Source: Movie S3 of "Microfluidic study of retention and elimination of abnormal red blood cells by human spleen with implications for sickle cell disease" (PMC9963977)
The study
The authors build an oxygen-controlled spleen-on-a-chip. One module (S-Chip) models the inter-endothelial slits of the spleen; another (M-Chip) models its macrophages. They compare red blood cells from healthy donors (AA) and from patients with homozygous sickle cell disease (SS), with normal or low oxygen.

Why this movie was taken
It is the SS, low-oxygen case in the S-Chip; companion movies show AA and SS cells at normal oxygen. Human SS cells, diluted to 10% hematocrit in buffer with albumin, are driven by gravity (about 3 kPa) through a channel with a curved row of 32 slits, each 3 µm wide, 5 µm deep and 15 µm long. Oxygen is lowered through a gas channel above (hypoxia is 2% O2); when the gas was switched relative to the clip is not stated. Single greyscale microscope view, no fluorescent marker. Flow appears to run left to right. Played at 4× speed; no clock or scale bar is visible in the frames supplied.

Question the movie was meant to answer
How do SS cells under low oxygen look and behave before, at and beyond the slits, and does the state of the slits change over time?

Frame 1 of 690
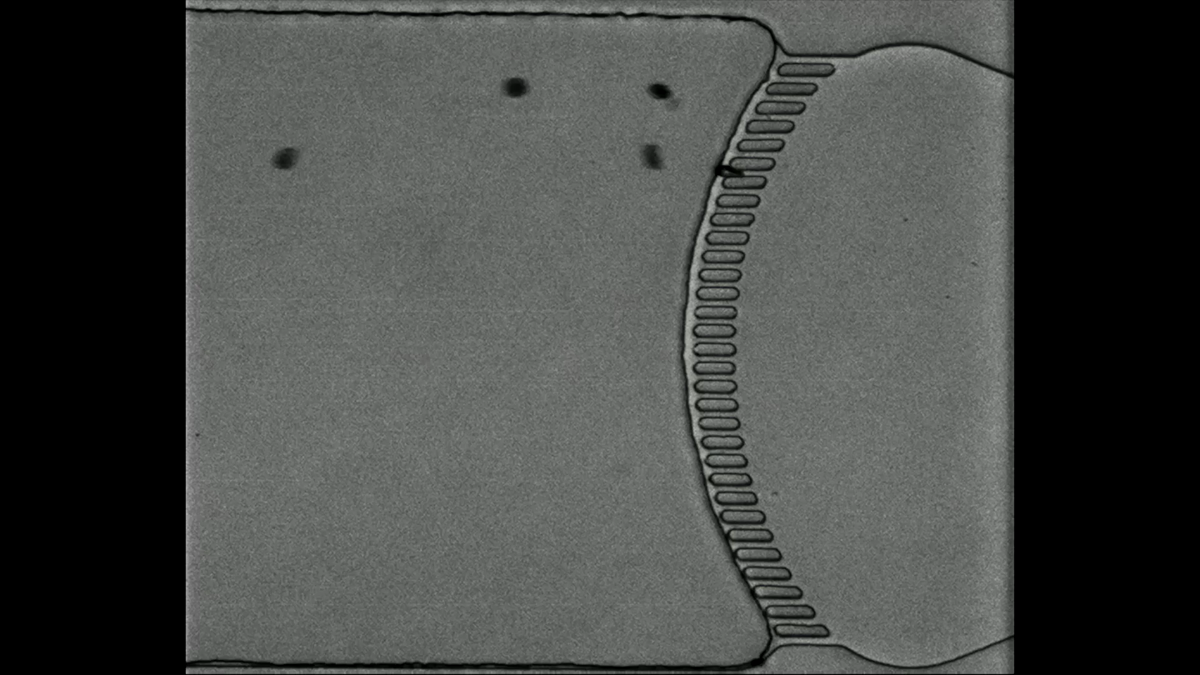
In the spleen's red pulp, red cells return to the circulation by squeezing through narrow slits between the endothelial cells of the venous sinuses, a physical test of each cell's deformability. This chip reproduces that test. The pillars of the curved row act as the endothelial cells, and the 3 µm gaps between them are the slits. A healthy red cell, a disc about 8 µm across, passes by folding and stretching, because its membrane is flexible, its surface area exceeds what its volume needs, and its haemoglobin is fluid. In SS cells, deoxygenated haemoglobin S polymerises into stiff fibres that can distort the cell and make it rigid. The experiment asks whether such cells then lodge in the slits and obstruct them.

At this moment the first few cells are arriving and the filter is almost entirely open. Four dark cells, visible without label because haemoglobin and the cell body absorb and refract light, are spread through the upstream channel; they are too blurred to judge as sickled or not. One dark, elongated body sits at the mouth of a slit in the upper part of the row, probably an early-retained cell, though one frame cannot exclude debris or a cell in transit. No cells are recognisable downstream. Whether haemoglobin has already polymerised cannot be told yet.

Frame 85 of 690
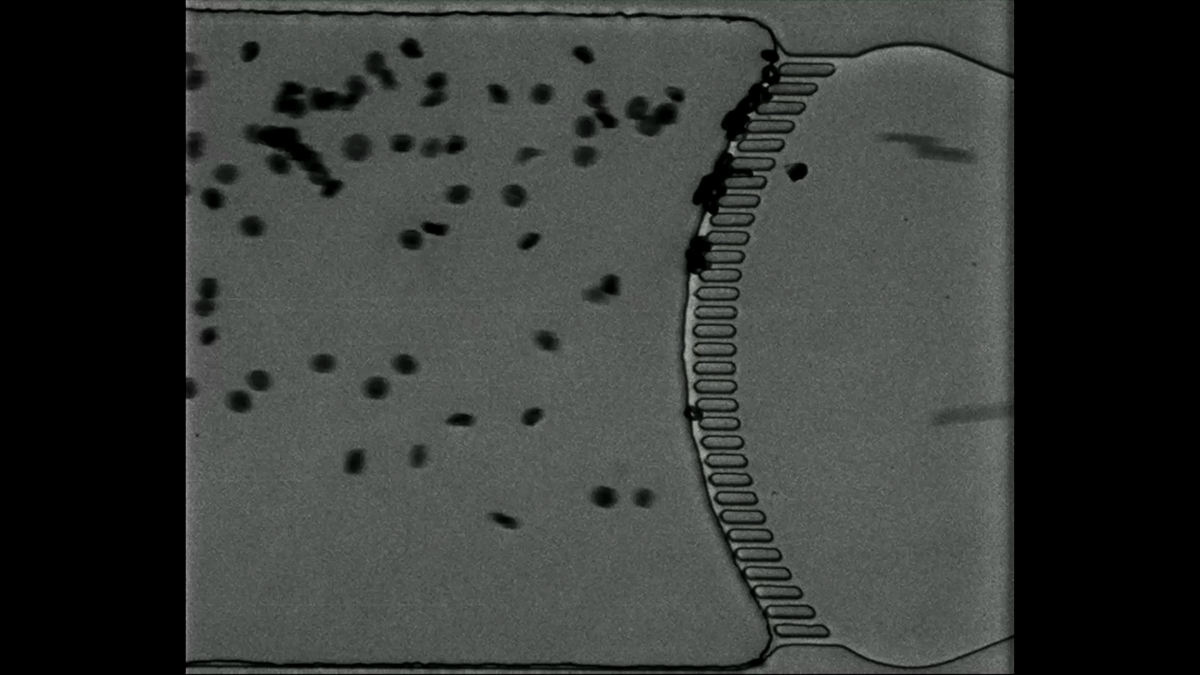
The slits are now sorting the SS cells: some pass, while others stay at the entrances and begin to obstruct the upper part of the row. The body noted at first stays in place and gathers more cells, so it is a lasting obstruction, though debris could still have seeded it. Further deposits form near the upper corner, then merge into larger clusters as more cells arrive. Most lower slits remain open, probably because more cells arrive along the upper side.

Faint streaks downstream are cells that got through and are moving fast enough to blur. Retention is therefore selective, consistent with the known variation among SS cells in haemoglobin concentration, fetal haemoglobin and membrane damage. Stiff cells probably lodge first and trap others behind them. One cell beyond the slits has stayed put since early in the interval, probably stuck to the wall. Upstream cells are mostly round or oval, with a few elongated, so polymerisation under hypoxia cannot be separated from pre-existing stiffness.

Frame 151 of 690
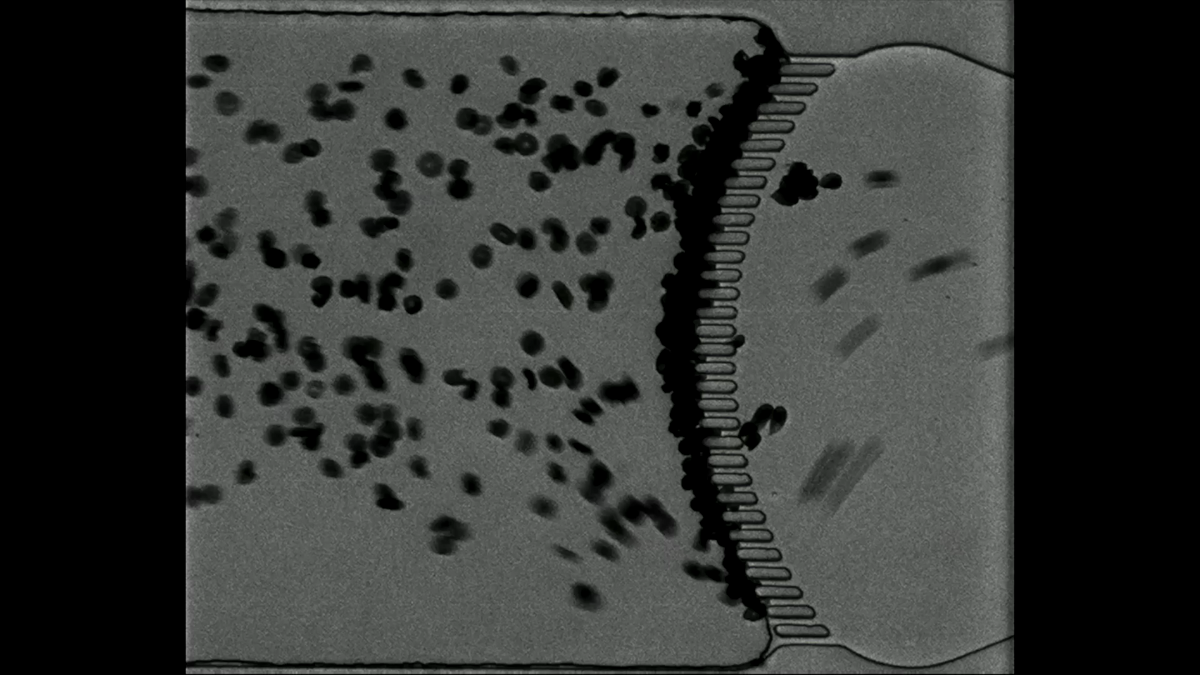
The SS cells have turned separate blockages into an almost continuous plug: the clusters thickened and joined down the row, leaving only the lowest slits clear. Retention followed the cell supply and probably the flow as well. As the upper slits clogged, their resistance would have risen, diverting plasma-free buffer and cells toward open slits below. Approaching cells now slant downward and blur most near the lower slits, while those facing the upper plug look sharper and so slower; downstream streaks angle up from the lower side.

Some cells still get through, so the row is obstructed but not sealed. The plug is several cells deep, so a cell can now be held without testing a slit itself, and being retained no longer proves it is stiff. Beyond the slits, the stuck cell has gathered others and a second cluster sits near the lower-middle exits, suggesting adhesion as well as mechanical trapping.

Many arriving cells remain discs, some with pale centres. The few bent or narrow ones could be sickled or seen edge-on, so new polymerisation remains unproven.

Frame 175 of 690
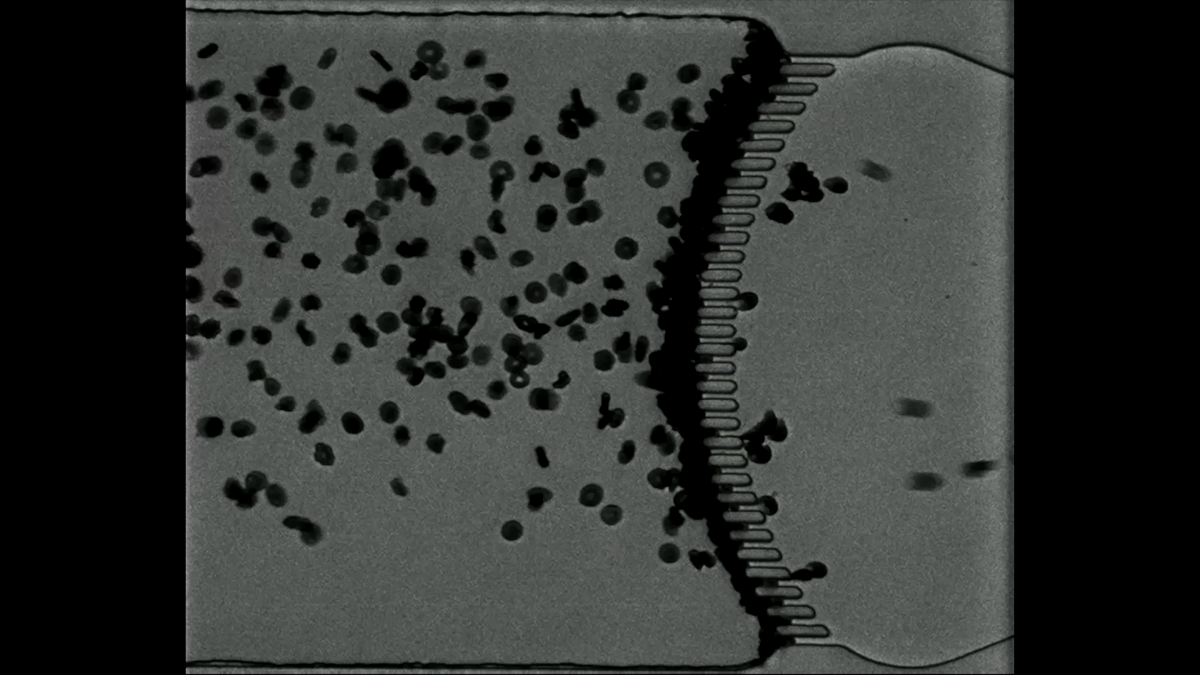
The SS cells have now closed the last easy bypass: the plug extends across the lowest slits, so the whole row is obstructed. Early in the interval, cells still streaked through the bottom corner. Those streaks then disappeared, and the cells upstream became much sharper, meaning they are moving more slowly. With a roughly constant driving pressure, this fits rising resistance through the packed cells and slits, much as congestion would restrict flow through the spleen's red pulp.

Filtration has not stopped, because a few short streaks still appear downstream. More cells now sit sharply outlined at the slit exits. Some are probably emerging slowly, but one mid-row cell has stayed since the previous note, so adhesion or incomplete exit is also likely. The lower-middle exit cluster changes shape, so it is not a fixed mass.

Slower motion makes cell shapes easier to read: pale-centred discs persist beside narrow and irregular cells. Their clearer outlines alone do not show new haemoglobin polymerisation.

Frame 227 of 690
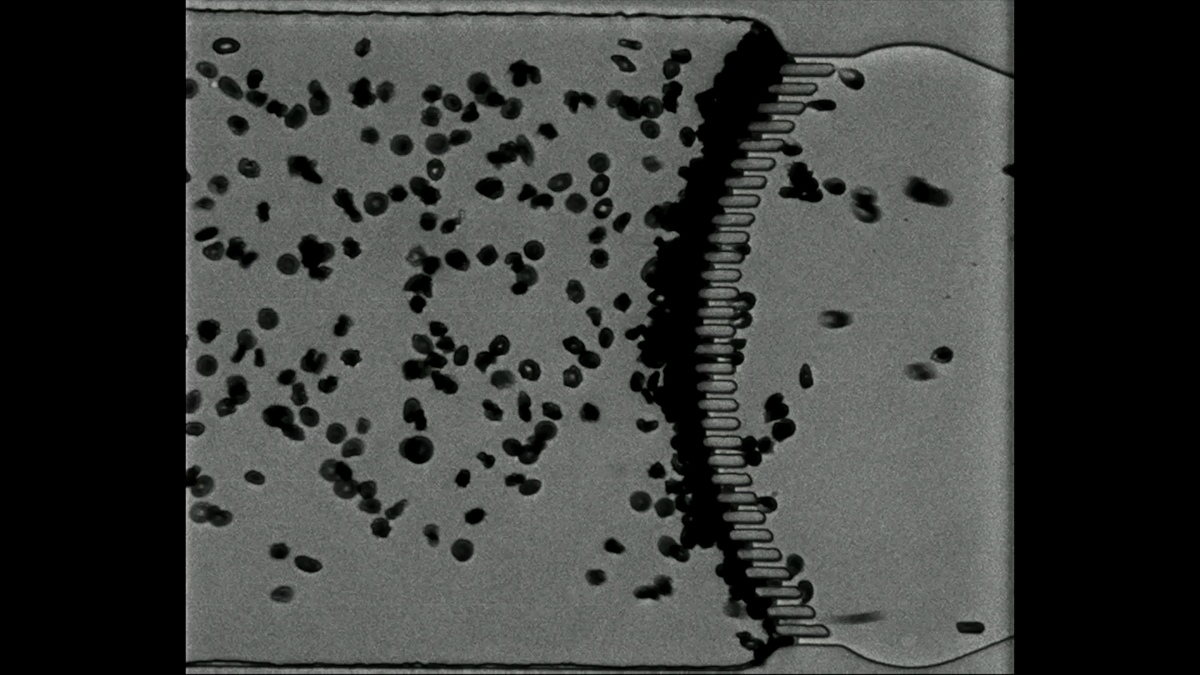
The obstruction proves reversible at its weakest point: the lowest slits reopened, clogged again, and now seem to be opening a second time. While the first bypass was open, SS cells streamed toward the bottom corner and streaked away beyond it; when it closed, the upstream cells slowed and sharpened. The closure reported last time was therefore temporary. The thinner plug there probably gave way as cells deformed through or shifted under pressure. Now a gap has appeared in it, with a blurred cell approaching and a streak leaving.

The rest of the plug thickens but also leaks: with the corner still shut, a burst of cells left the lower-middle exits in a chain, and the cluster attached there came away smaller. Soon after, two cells held on the upper cluster broke free.

More cells sit at the exits. A teardrop-shaped cell has stayed by the top slit for most of the interval, suggesting adhesion or a trapped trailing end, and a rod-shaped cell has lodged near the lower outlet.

Upstream, more cells now look angular or jagged, though pale-centred discs remain. This fits haemoglobin polymerisation distorting some cells, but slower motion also sharpens outlines, and different cells are being compared.

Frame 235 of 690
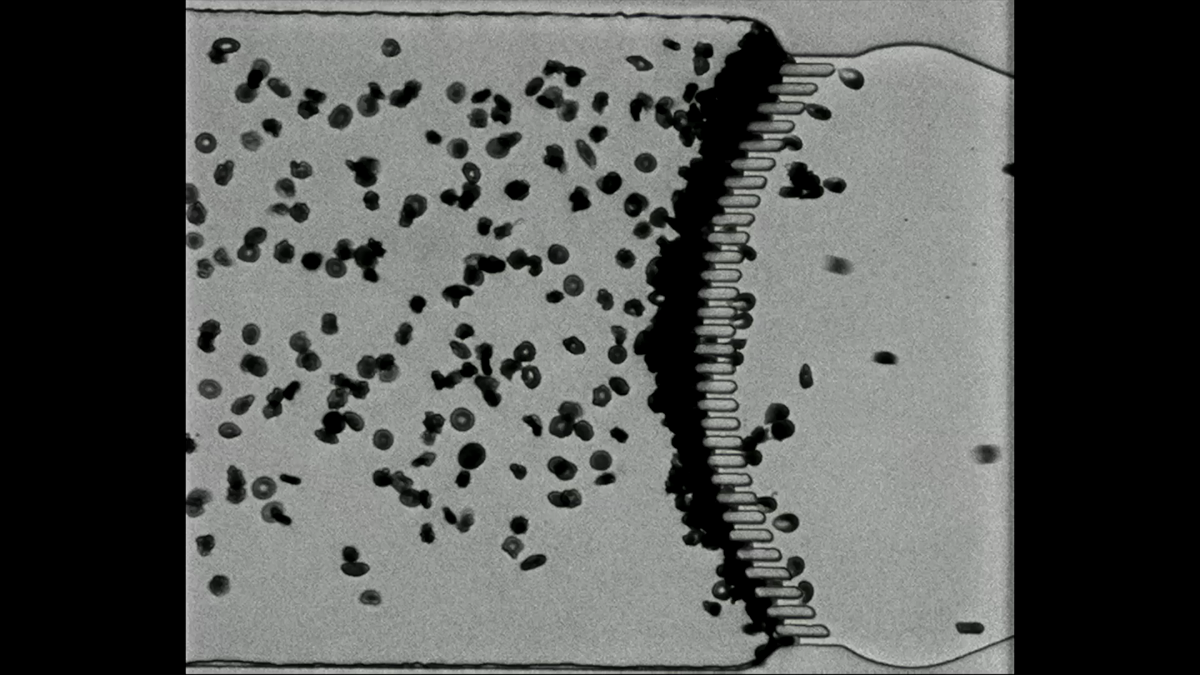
The second opening at the lowest slits was also brief: SS cells have filled the gap again, so the whole row is obstructed. The blurred approaching cell and exit streak are gone, and sharply outlined cells, one pale-centred, now rest against the plug there. Upstream cells advance only a few cell widths, as expected if packed cells carry most of the pressure drop. This corner seems to alternate between yielding and clogging, probably because its plug is thin and any new flow brings more cells to it.

Slow passage continues. A few slightly blurred cells drift downstream, and a pale-centred cell now lies just beyond the lower slits, probably having squeezed through. The older exit cells mostly stay, favouring adhesion or trapped tails over slow release.

Some upstream cells can now be followed: one helmet-like cell and one with a fine thread extending ahead of it keep their shapes while moving. This fits stiffness, but shows no new sickling. Pale-centred discs still travel alongside them.

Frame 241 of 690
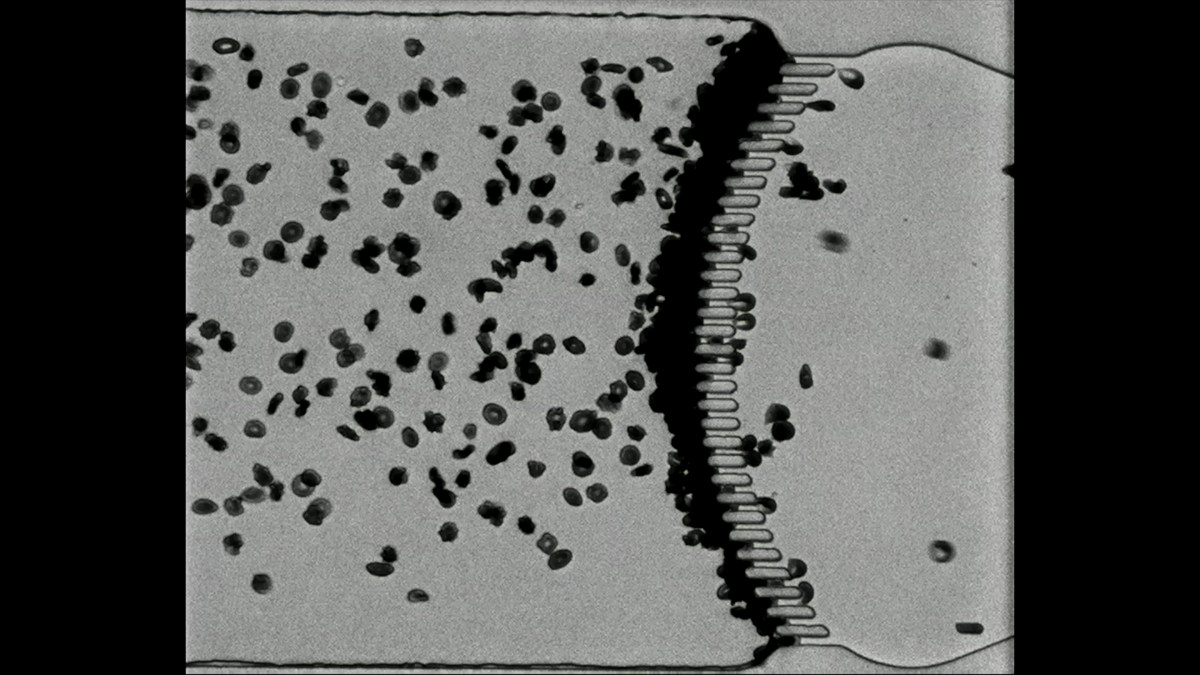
Passage continues slowly through a row that stays obstructed. SS cells upstream advance only about one to two cell diameters, so the packed plug probably still carries most of the pressure drop. At the lowest slits, the pale-centred cell and its neighbour at the plug's face have merged into it, and no bypass reopens.

The pale-centred cell just beyond the lower slits has gone, and a similar one now lies well downstream. It is probably the same cell, which would confirm that some discs still pass and detach. Most older exit cells stay, including the teardrop, so retention there remains selective.

Adhesion also appears upstream: a few cells keep their places while neighbours pass them, so they are probably stuck to the channel floor or roof.

The helmet-like cell now looks more hooked, which could simply be tumbling. The fine thread noted earlier is no longer visible; a tiny ring now lies ahead of that cell, but whether it is a shed fragment is unclear. New sickling remains unproven.

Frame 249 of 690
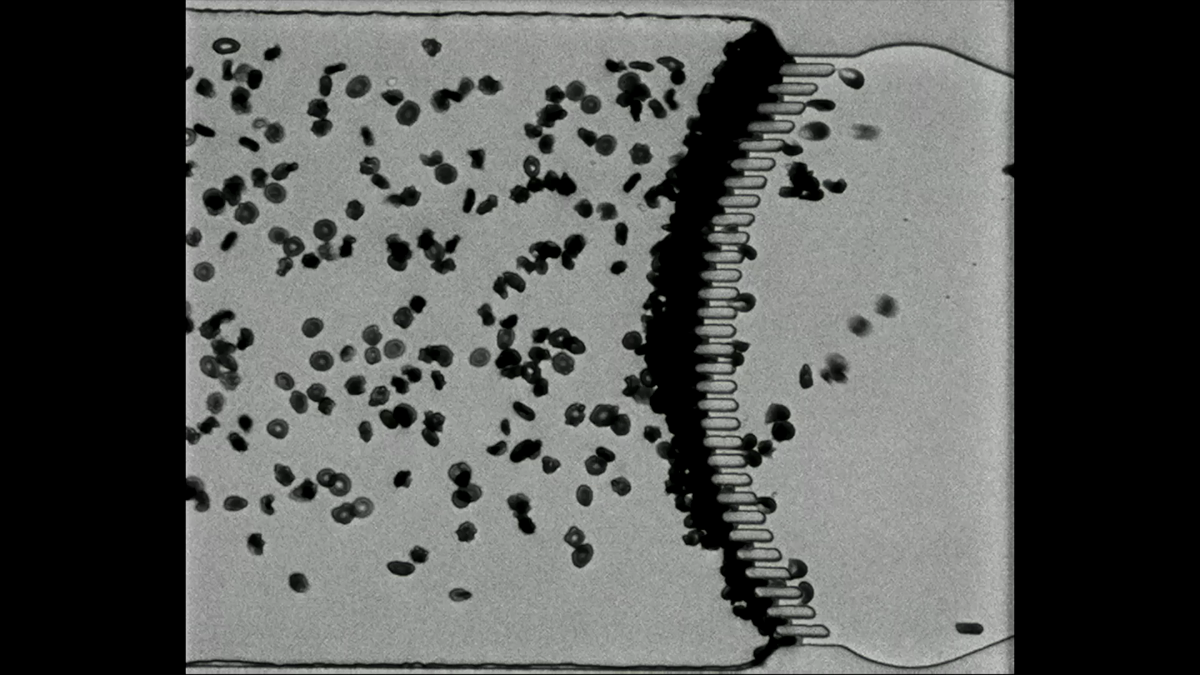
The thick upper part of the plug leaks again, so slow passage is not confined to the thin lower corner. Two cells absent before lie in line beyond the upper slits, one near the exits and one blurred further on. They probably squeezed through in succession, perhaps held within the plug or slits for some time first. Three other cells drift downstream, and one mid-row exit cell is gone, probably detached, while the teardrop and most other exit cells hold.

The lowest slits stay blocked and SS cells upstream advance only one to two diameters, so these leaks barely relieve the overall resistance. A dark cell upstream keeps its place as others pass, again favouring wall adhesion.

The hooked cell noted earlier now looks like an oval cell touching a narrower one, so its shape was probably overlap rather than sickling. Angular, spiky cells still travel among smooth discs, showing mixed shapes but not new polymerisation.

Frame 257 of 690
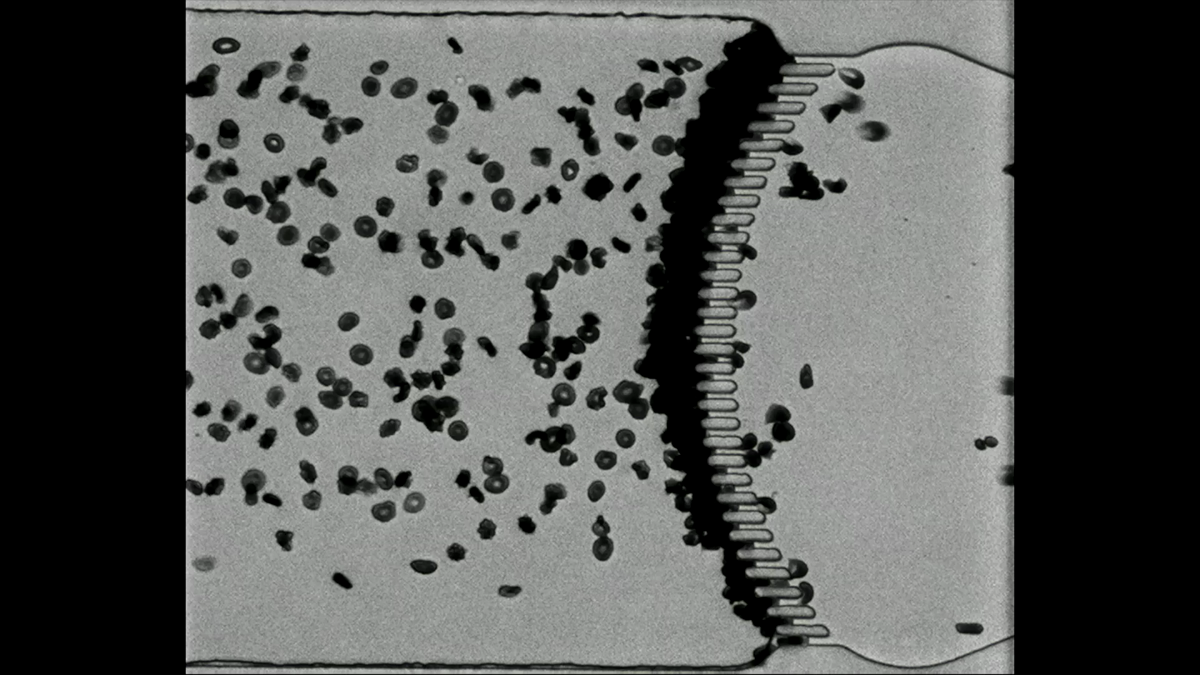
The obstructed row keeps leaking SS cells through its thick upper part. The cell near the upper exits last time appears to have moved on and blurred, and another blurred cell lies behind it. Cells reaching this region one after another suggest that one or a few slits there still carry some flow through the packed cells. Beside them, the cell tethered by a stretched tail at a nearby exit has not washed away: its tail is gone, and in its place, slightly farther out, sits a compact, faceted cell. It probably pulled free of the slit and caught on the wall; the sharper outline fits haemoglobin polymerising as it was held, though turning in the flow could contribute. The earlier downstream drifters have left their positions, while the teardrop, the nearby cluster and most other exit cells hold.

Overall resistance still seems high, since upstream cells advance only one to two diameters. An elongated body occupies the lowest slit and stands out more clearly from a thinner corner plug, perhaps a cell deforming through, but no bypass has opened.

Three upstream cells keep their places as neighbours pass, strengthening the case for wall adhesion. A comma-shaped cell beside a disc could be sickled, bent or partly overlapped.

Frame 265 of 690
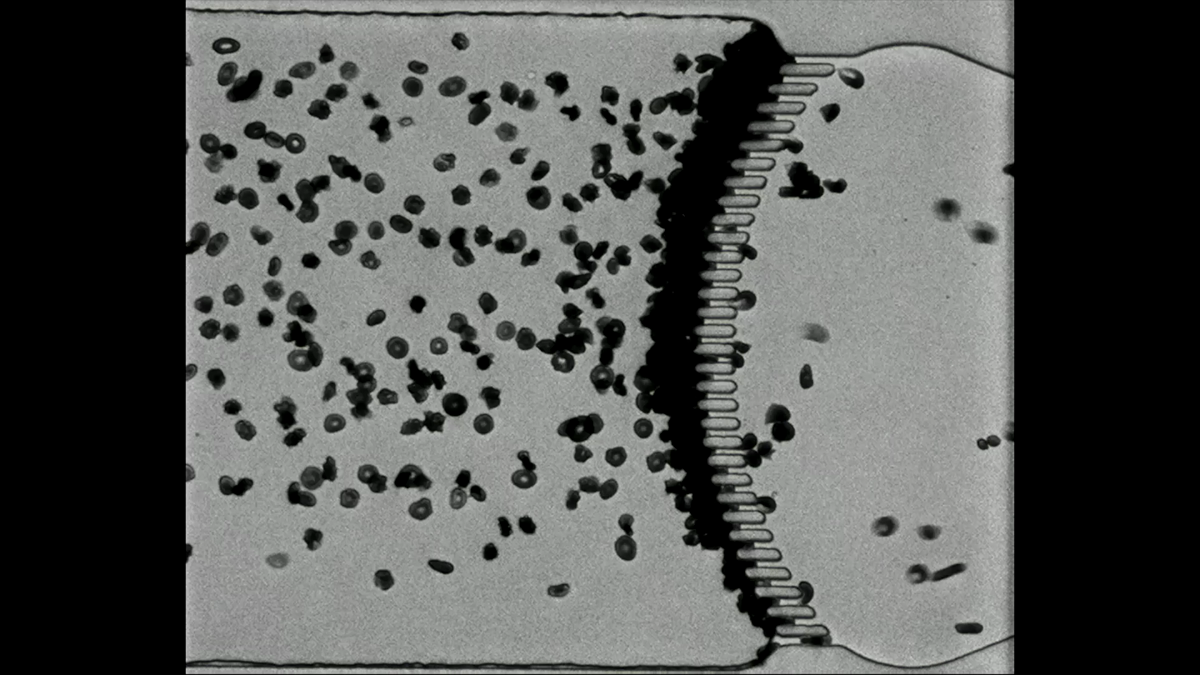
The thin lower corner is leaking SS cells again, while the row as a whole stays obstructed. Four cells absent before now lie beyond the lower slits, three roundish and one rod-like, and the lower corner plug looks slimmer. One exit cell there has gone, so it probably joined them. The elongated body in the lowest slit now sits at its exit, supporting slow, deformed passage. The rod-like cell could be stretched, sickled or edge-on.

The two cells that left the upper slits are probably the blurred pair now well downstream, but no new ones follow, so that leak seems intermittent. The teardrop and most other exit cells hold.

Upstream cells advance about two diameters, and the same few stay fixed. The comma-shaped cell has merged into the outline of its disc, which favours overlap or tumbling. Many spiky cells resemble the "holly-leaf" forms known from deoxygenated SS blood, but crenation from buffer or handling could look alike, and smooth discs persist.

